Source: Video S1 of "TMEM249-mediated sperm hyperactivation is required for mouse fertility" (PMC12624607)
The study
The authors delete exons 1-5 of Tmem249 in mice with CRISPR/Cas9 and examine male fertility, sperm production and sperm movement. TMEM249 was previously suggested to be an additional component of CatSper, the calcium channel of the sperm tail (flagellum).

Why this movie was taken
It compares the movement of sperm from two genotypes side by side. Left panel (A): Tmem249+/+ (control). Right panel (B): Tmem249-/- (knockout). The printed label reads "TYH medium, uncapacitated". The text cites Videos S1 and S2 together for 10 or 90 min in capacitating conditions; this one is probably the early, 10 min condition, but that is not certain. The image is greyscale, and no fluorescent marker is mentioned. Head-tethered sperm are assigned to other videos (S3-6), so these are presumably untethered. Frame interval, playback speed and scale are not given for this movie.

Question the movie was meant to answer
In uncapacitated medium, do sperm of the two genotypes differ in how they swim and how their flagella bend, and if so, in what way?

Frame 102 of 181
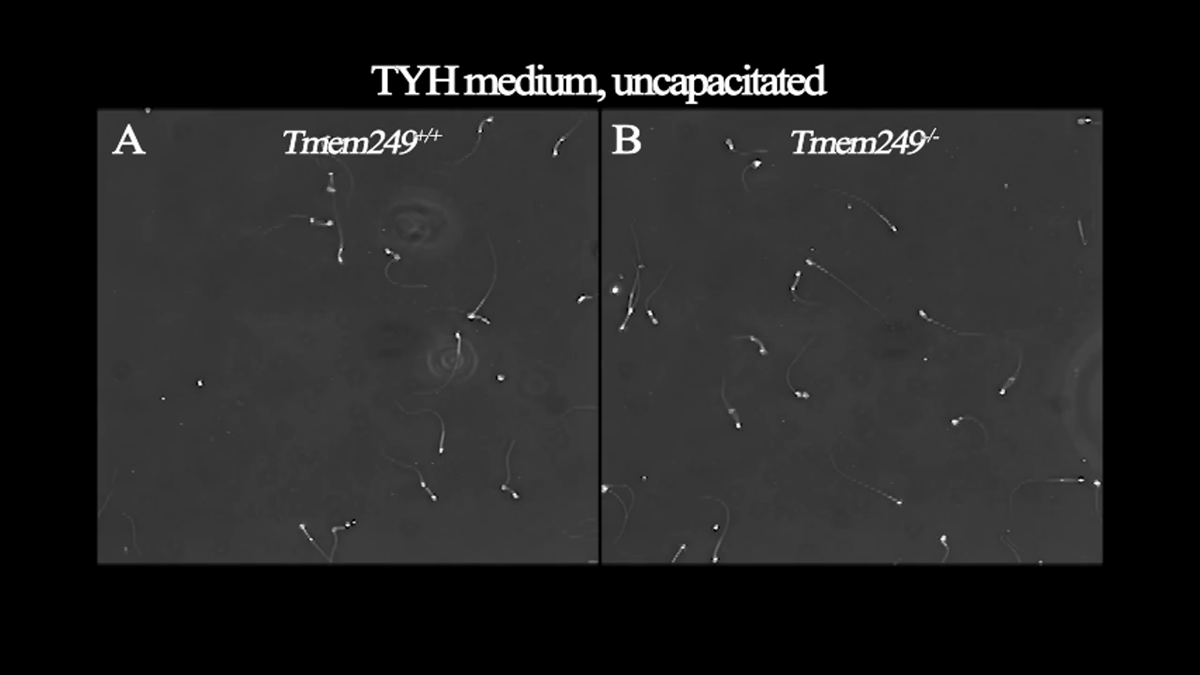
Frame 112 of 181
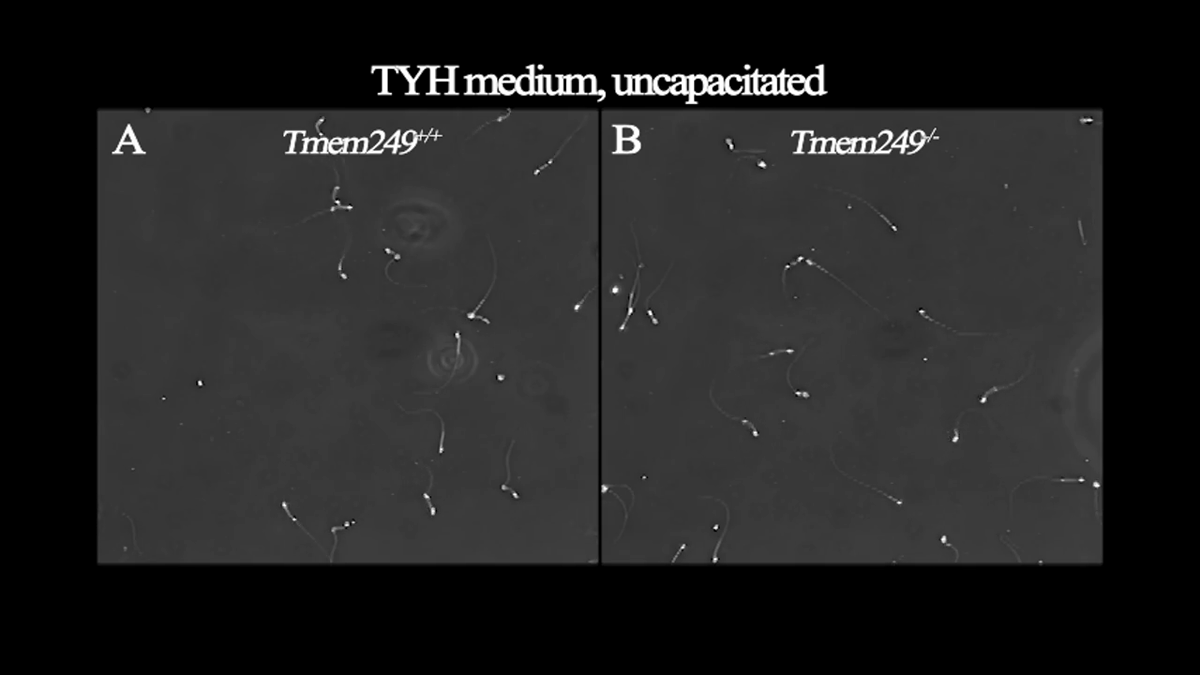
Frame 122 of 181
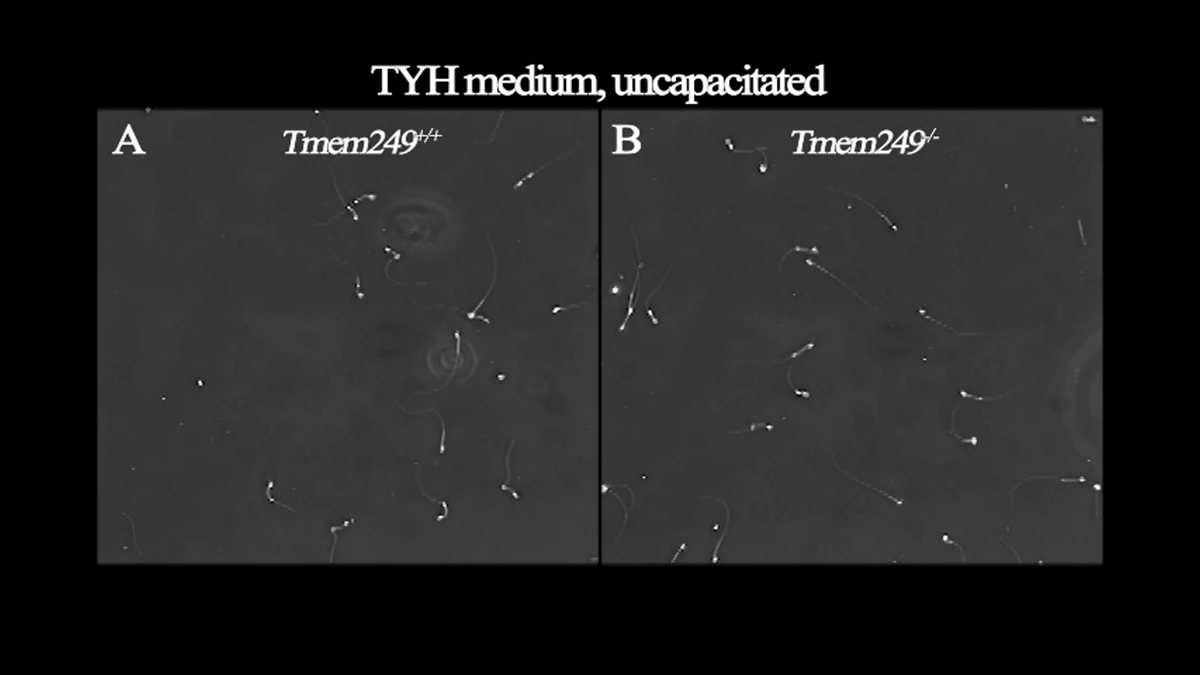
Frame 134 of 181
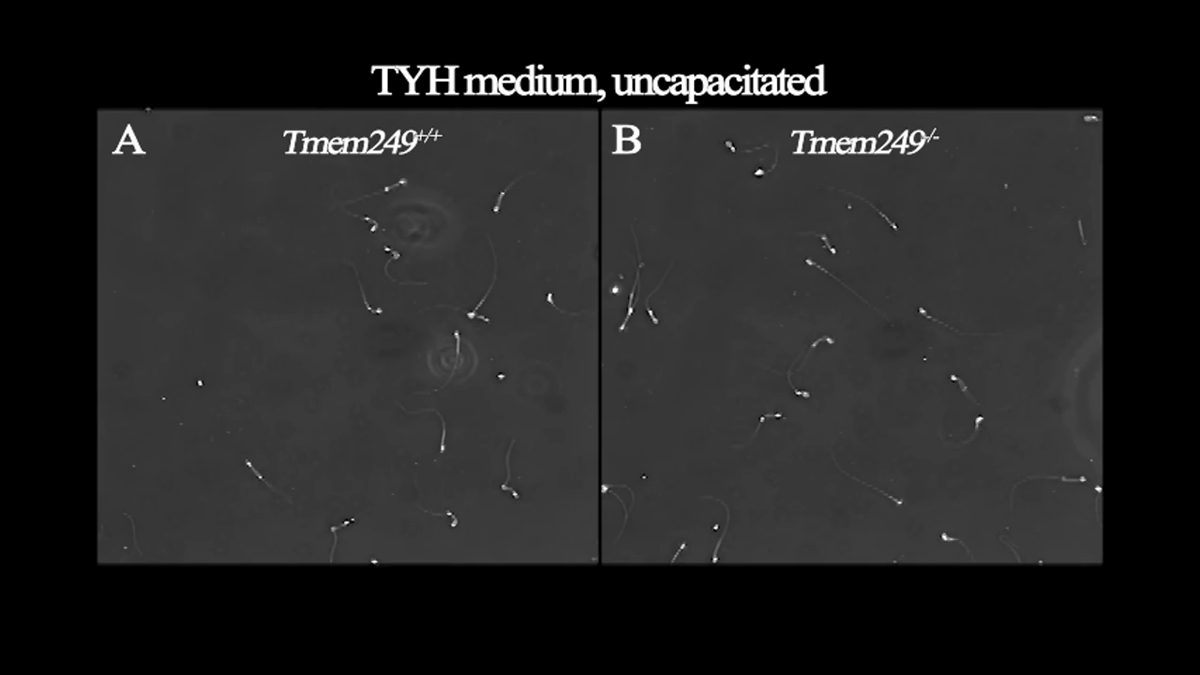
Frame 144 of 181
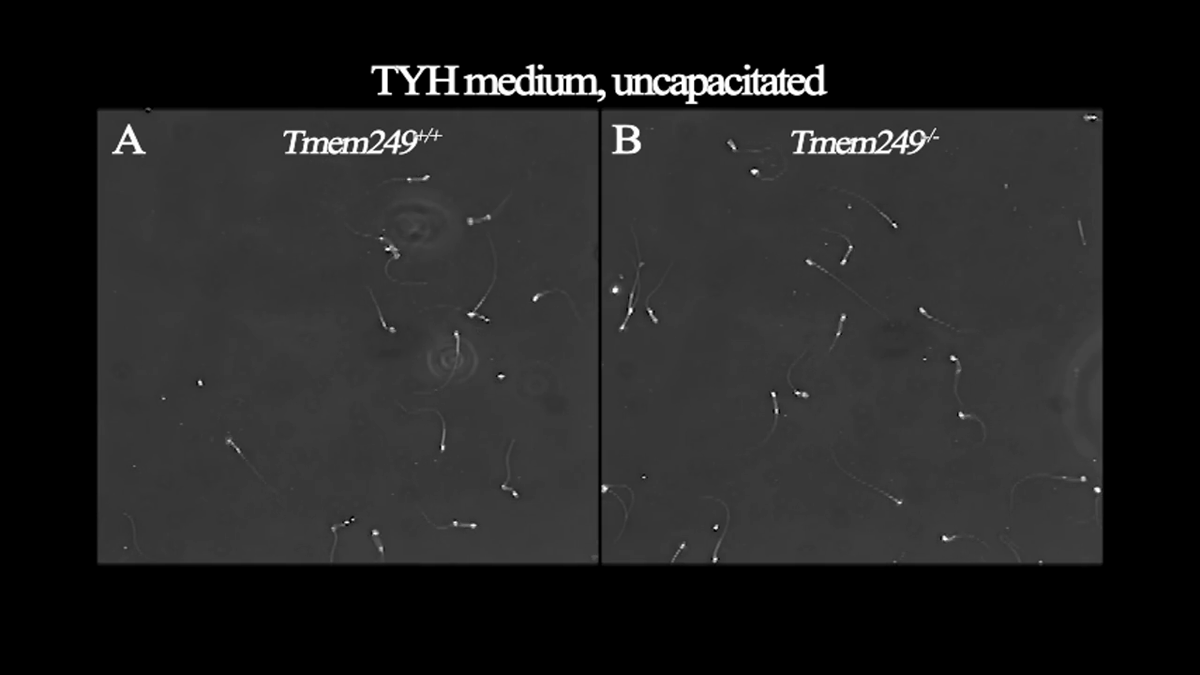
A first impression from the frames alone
One uncapacitated control sperm beats with a slow, large bend of the whole tail, unlike its neighbours. The frames show this cell holding one tail shape over several sampled frames, then changing to another. It is tail-up with head down around 109–119, J-shaped with head up around 129–139, arched with head lowered at 144–145, J-shaped again at 150–155, then arched through 160–175. Its shape hardly changes between consecutive frames 164 and 165, while nearby controls change visibly in one frame. Its bend runs far into the principal piece rather than staying in the midpiece, its head yaws widely, and it gains clearly less ground than the downward control. Hyperactivated mouse sperm are known for deep, slow, large-amplitude bends. This could be early or spontaneous hyperactivation in a medium labelled uncapacitated, or an energy-poor or surface-dragged cell. No translating knockout visibly does this, but one cell cannot show a genotype difference. The notes treated it only as a control that veers.

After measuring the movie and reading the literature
One control sperm beats slowly, pausing while bent
In a film of mouse sperm labelled uncapacitated, one normal sperm out of about twenty tracked swings its whole tail slowly and lingers in the bent position while its neighbours beat every few frames, but a single cell cannot show why, and slow or deep-bending sperm are already well known.

What cannot be tested comes first: this is one cell, with no repeat movie of the condition, no high-speed footage and no readout of calcium, energy or adhesion. Its cause is therefore open.

What is seen is real. One of 22 moving control tracks, entering beside the divider at about frame 96, swings head and tail slowly from side to side through intermediate shapes. The traced axis stays on one side for about 15 frames, on the other for about 17, switches twice within about 7 frames each, then stays on the first side for about 17. Two of these three long phases are near-flat holds, both on the same side; the third contains a partial swing. Switches take 2-7 frames. The bend reaches into the principal piece, though the tail is faint. Neighbours checked frame by frame change midpiece shape in about 1-3 frames. Shape similarity is 0.96 against 0.54-0.75 in the other 21 control tracks, but that score favours compact cells, ran straight through a side switch, and a blob-orientation measure separated the cell poorly. The crops and the trace are the evidence.

The surrounding claims need trimming. Its path speed is the lowest of 30 control tracks, but net progress is within their range. Three of 18 knockout tracks also keep a large bend for many frames; these circle nearly on the spot with a one-sided bend, so they are not the same behaviour. The remaining knockouts were not all viewed frame by frame.

Time is inferred. A knockout loop that Fig. S4E seems to show over 3 s takes about 90 frames here, giving about 30 frames per second; the panel labelled 1 s does not fit this well. If right, holds last about half a second, longer than a beat of the 3.7 Hz hyperactivated sperm in PMC4354980.

A poorly activated or compromised cell fits the irregular holds. Early hyperactivation fits the deep bends and the one similar control cell among three viewed in the capacitated movie. Surface drag fits the jerky advance. The label says uncapacitated while the text cites the movie with capacitating conditions. A missing midpiece spot accompanies slowness in four of four slowest tracks and weakly in S2 (rho -0.19), but not overall in the main movie (rho 0.10), and the score is biased.

The paper's text, Fig. 1 and Fig. S4 do not report this cell. Slow, deep and side-switching beats and transient attachment are established; only the irregular pauses of one cell are left, a real but ordinary observation.

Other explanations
(1) Early or spontaneous hyperactivation, about 30%. For: deep bends into the principal piece, wide yaw, wild type, 1 similar control cell in capacitated S2; capacitated epididymal mouse sperm switch between pro-hook and anti-hook bending; the text cites S1 under capacitating conditions. Against: irregular long holds, the printed label, no calcium readout. (2) Surface drag or transient sticking, about 20%. For: jerky head advance with near-still phases (113-119, 134-139); transient attachment is known. Against: the head moves about 100 px overall with no fixed tether point. No adhesion test is possible. (3) Aliasing of a fast beat, about 5%; no full-rate footage exists to exclude it. Against: many consecutive intermediate shapes, a crisp tail, irregular intervals, fast-looking neighbours at the same sampling. For: some switches take only 2 frames. (4) Repeated frames or compression, under 2%. (5) Missing distal-midpiece bright spot (probably a droplet) linked to slowness, about 3% as cause. For: the four highest-scoring main-movie tracks (1 control, 3 knockout) have spot scores 0.00-0.01 and all 36 others at least 0.52; in S2, 207 tracks give rho -0.19, p 0.007. Against: main-movie rho 0.10, p 0.55; the pose score favours compact cells; viewed S2 spot-poor knockouts did not alternate slowly.

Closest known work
Nearest: PMC4354980 (opened, passages): free-swimming and loosely tethered mouse sperm, resting, activated and hyperactivated, with a hyperactivated cell at 3.7 Hz, extreme curvature and transient attachments. Same: slow beats, deep bends, transient sticking, cell variety. Left as new: only the irregular holds in one cell, which the passages read do not mention. PMC4440731 (opened, passages): capacitated epididymal mouse sperm repeatedly switch the side of the dominant bend. Same: two-sided large bends; differs: after capacitation, many cells. PMC9941515 (opened, passages): Odf4-null hairpin sperm with retained droplets; differs: mutant with an immobile midpiece. PMC3854790, PMC2991337, PMC3401232: search openings only, not opened; calcium, bicarbonate and glucose control of beating.

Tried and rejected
Orientation from blob moments separated the cell poorly. A first pose-correlation script returned no output and was replaced, whose score proved biased to compact shapes. Missing-spot hypothesis not established (statistics in rivals). Repeated frames rejected; aliasing judged unlikely but not excluded. Genotype difference untested: one cell. Full principal-piece curvature untraceable at this signal. Speed in micrometres not attempted: no printed scale.

